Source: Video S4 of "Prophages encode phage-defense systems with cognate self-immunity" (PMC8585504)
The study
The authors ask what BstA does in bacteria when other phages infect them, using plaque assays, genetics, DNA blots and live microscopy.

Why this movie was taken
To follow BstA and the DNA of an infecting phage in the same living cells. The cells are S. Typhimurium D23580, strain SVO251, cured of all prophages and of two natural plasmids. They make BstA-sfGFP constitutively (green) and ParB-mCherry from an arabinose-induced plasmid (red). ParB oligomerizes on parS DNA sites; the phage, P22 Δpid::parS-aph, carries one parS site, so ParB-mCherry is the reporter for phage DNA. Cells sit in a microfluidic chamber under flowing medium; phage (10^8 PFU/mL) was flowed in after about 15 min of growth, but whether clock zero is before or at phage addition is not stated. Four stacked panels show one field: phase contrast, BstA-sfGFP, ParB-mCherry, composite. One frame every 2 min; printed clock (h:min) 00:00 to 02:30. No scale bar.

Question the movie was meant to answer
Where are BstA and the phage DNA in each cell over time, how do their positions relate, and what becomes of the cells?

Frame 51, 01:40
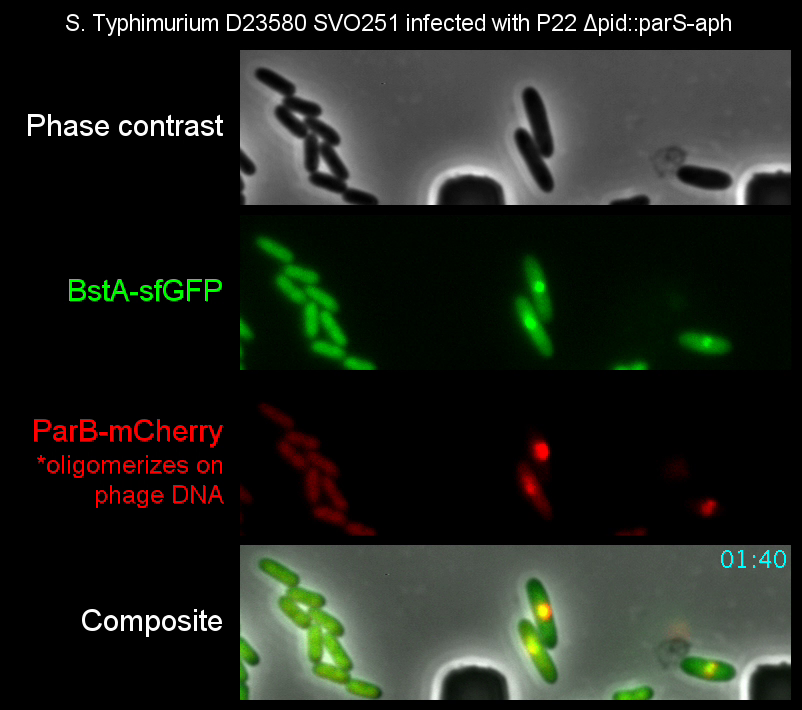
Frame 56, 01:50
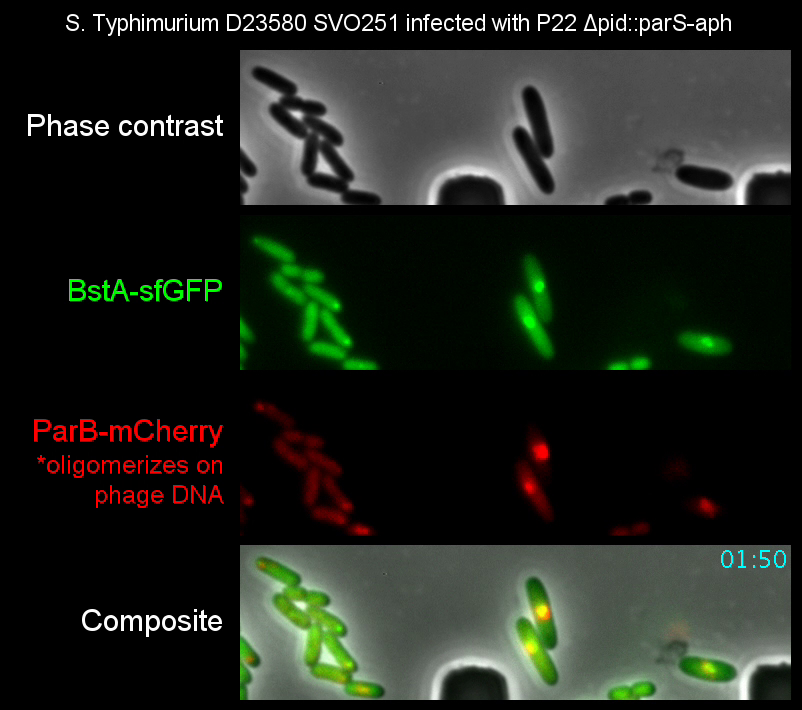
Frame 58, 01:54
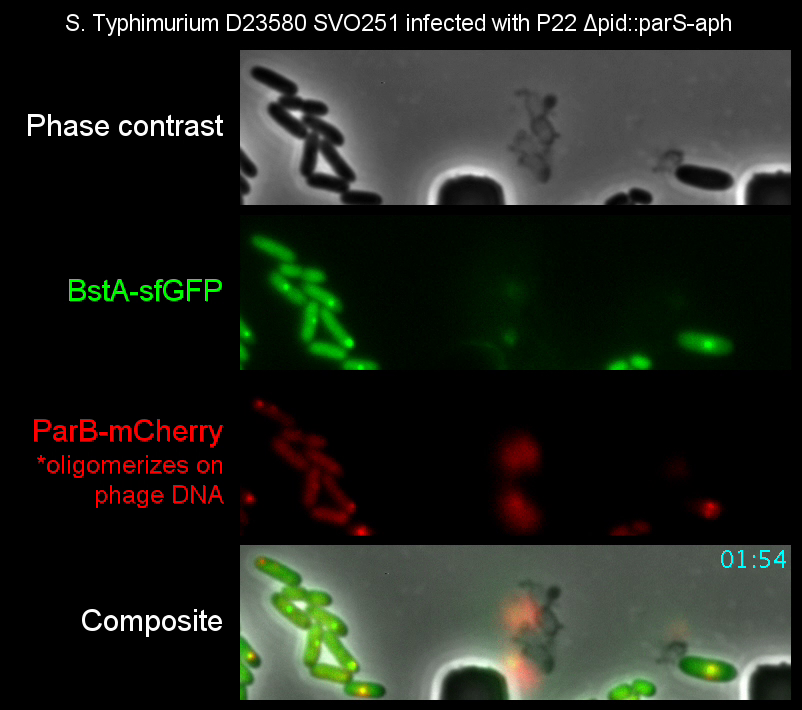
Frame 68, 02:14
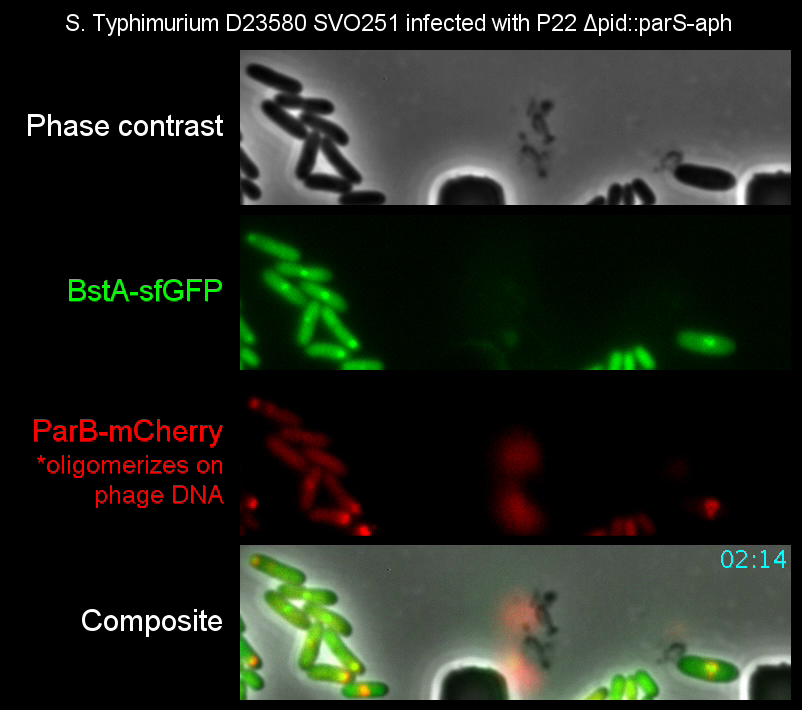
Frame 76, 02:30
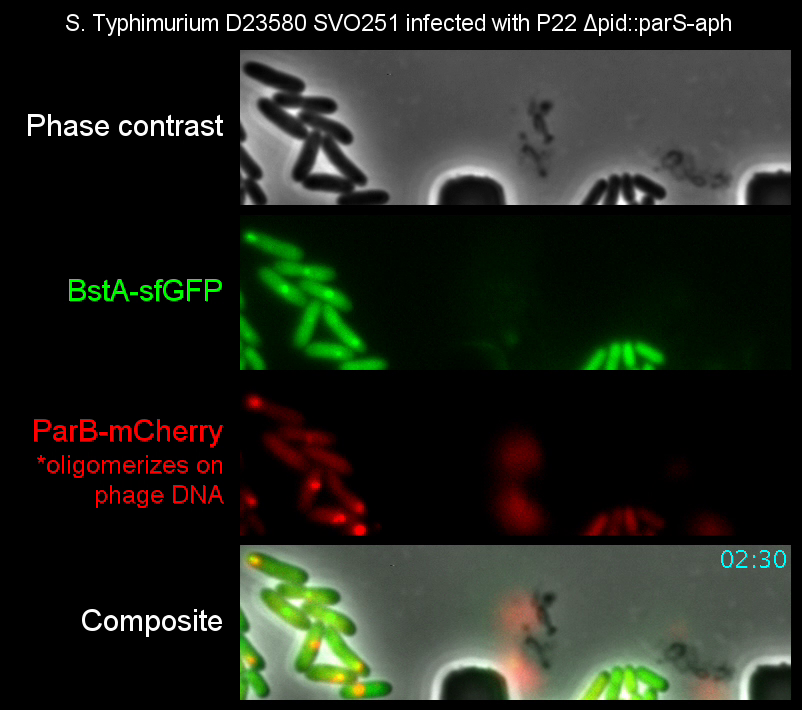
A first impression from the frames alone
Phage DNA is detectable for about half an hour before BstA gathers strongly on it. Seen: this cell has a ParB focus from about 01:46 with only slight BstA enrichment, which then fades. A second ParB spot beside it is visible by about 02:00. Clear BstA foci appear on both only around 02:18, and by 02:30 the ParB spots have merged into one brighter focus with BstA. In the early hosts whose order is resolved, BstA followed ParB by about 2-6 min. Inference: ParB-bound phage DNA alone may not be enough to recruit BstA. A later step, such as the start of replication or production of a phage protein, may be needed, so this cell may have held quiet phage DNA that became active late. A second infection of the same cell is an alternative.

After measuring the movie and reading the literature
Defence protein spot gathers late on phage DNA
In one of nine cells with a visible phage-DNA spot, the defence protein BstA made a faint spot nearby at first, was undetectable there for about 20 minutes while the DNA spot stayed, and then gathered strongly.

The experiments that would decide the cause cannot be run on this movie: it has no independent marker of phage replication or transcription, no replication-defective phage, and ends before this cell's fate. What can be judged is timing.

The paper presents a simple order: a ParB focus marks phage DNA and BstA joins directly afterwards. Of nine cells with an early ParB focus, six follow that order within about 0-6 minutes, one has unresolved order, and one keeps ParB with only faint BstA. The ninth is the outermost cell of the left lineage. Its polar ParB focus appears at 01:44-01:46, but strong BstA gathers only at 02:14-02:18, on both ParB spots nearly together. From 01:54 to 02:12 BstA at that DNA is no higher than random places in uninfected cells, while neighbours show clear BstA foci. Edge sharpness stays flat, so a field-wide focus change is not the reason.

As ParB first appears, a small BstA dot sits at the same pole for three frames. It is about half the later height, is missed by my coarser measure, and lies 3-5 pixels from the ParB peak. I take it as real but cannot say that it is on the phage DNA. If it is, ParB-bound DNA can attract BstA at once, against the first reader's inference.

Other cells complicate the story. Three of twelve have BstA foci before, or without, a ParB focus. A cell at the image edge loses its BstA focus while its ParB stays bright. So ParB does not reliably time phage arrival, and missing BstA does not prove quiet DNA.

The explanation I favour, at about 40%, is quiet phage DNA that turned lytic late. P22 is temperate, and polar ParB-marked P22 DNA that does not go straight to lysis is documented in PMC4697819. The source itself concludes from bulk lysogeny and DNA blots that BstA responds to something specific to lytic replication. A hidden second infection, from phage in the flow, is close behind at 30%; release from lysed neighbours is less likely, since Figure 4D shows BstA-positive cells lysing without spreading infection.

What is new is narrow: one single-cell record of BstA absent from a persisting phage-DNA focus before gathering strongly. Figure S3D shows only the middle pair. It corrects "directly after" for one cell and is a lead, not a demonstrated mechanism.

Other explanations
1. A second infection of the same cell (about 30%). For: phage supplied in flow; three cells show BstA-recruiting sites that ParB misses or marks late. Against: strong BstA forms at the two ParB spots already present 16-28 min earlier. Release from lysed neighbours is weakly supported: Figure 4D reports that BstA+ cells lysed without secondary infection.
2. BstA joined promptly, left the DNA, and a later round followed (about 15%). For: the early dot; BstA loss with ParB kept in the left-edge cell. Against: dot is off the ParB peak; in the right pair BstA stays for tens of minutes.
3. Low local BstA pool or local height of the tip hiding a weak focus (about 10%). For: diffuse BstA is lower at the tip. Against: the whole-field focus test shows no change, ParB stays a clear focus and neighbours show BstA foci.
4. Misregistration, repeated frames or display scaling (under 5%): offset is 2-4 px and corrected; no repeats found.

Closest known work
PMC8585504 (opened, passages): same movie. Same: ParB then BstA, overlap, lytic-replication trigger inferred. Differs: no gap cell.
PMC4697819 (opened, passages): nearest independent paper. Same: P22 parS with GFP-ParB, polar non-lytic P22 DNA, idle single chromosomes in immune cells. Differs: no BstA.
PMC5303824 (opened, passages): lambda; variable DNA arrival, mixed decisions with delayed lysis. Differs: no defence protein.
PMC7393140 (opened, passages): lambda; DnaB recruitment precedes DNA replication. Differs: host replication protein.
PMC3573128 and PMC10066036 (abstract only): P22 carrier state and pid; Lsr2 at mycobacteriophage replication zones.
Left as new: one single-cell record of BstA absent from a persisting ParB-marked P22 focus before strong gathering.

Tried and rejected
Claim in my first draft that BstA foci elsewhere persist to lysis or the end: withdrawn, the left-edge cell loses its focus. Claim that lysed neighbours are a strong second-infection source: weakened by Figure 4D. Claim that the early dot coincides with a sharper image: not supported by the focus test. Axial kymograph ParB lane drifts off the focus late. Phase segmentation returned nothing usable. Whole-field band-pass null dominated by cell width. Percentile-within-cell ranking uninformative at the pole. Tracker drifted late in E, F, I, MB and the right cell after its neighbour lysed, so those late values are not used.

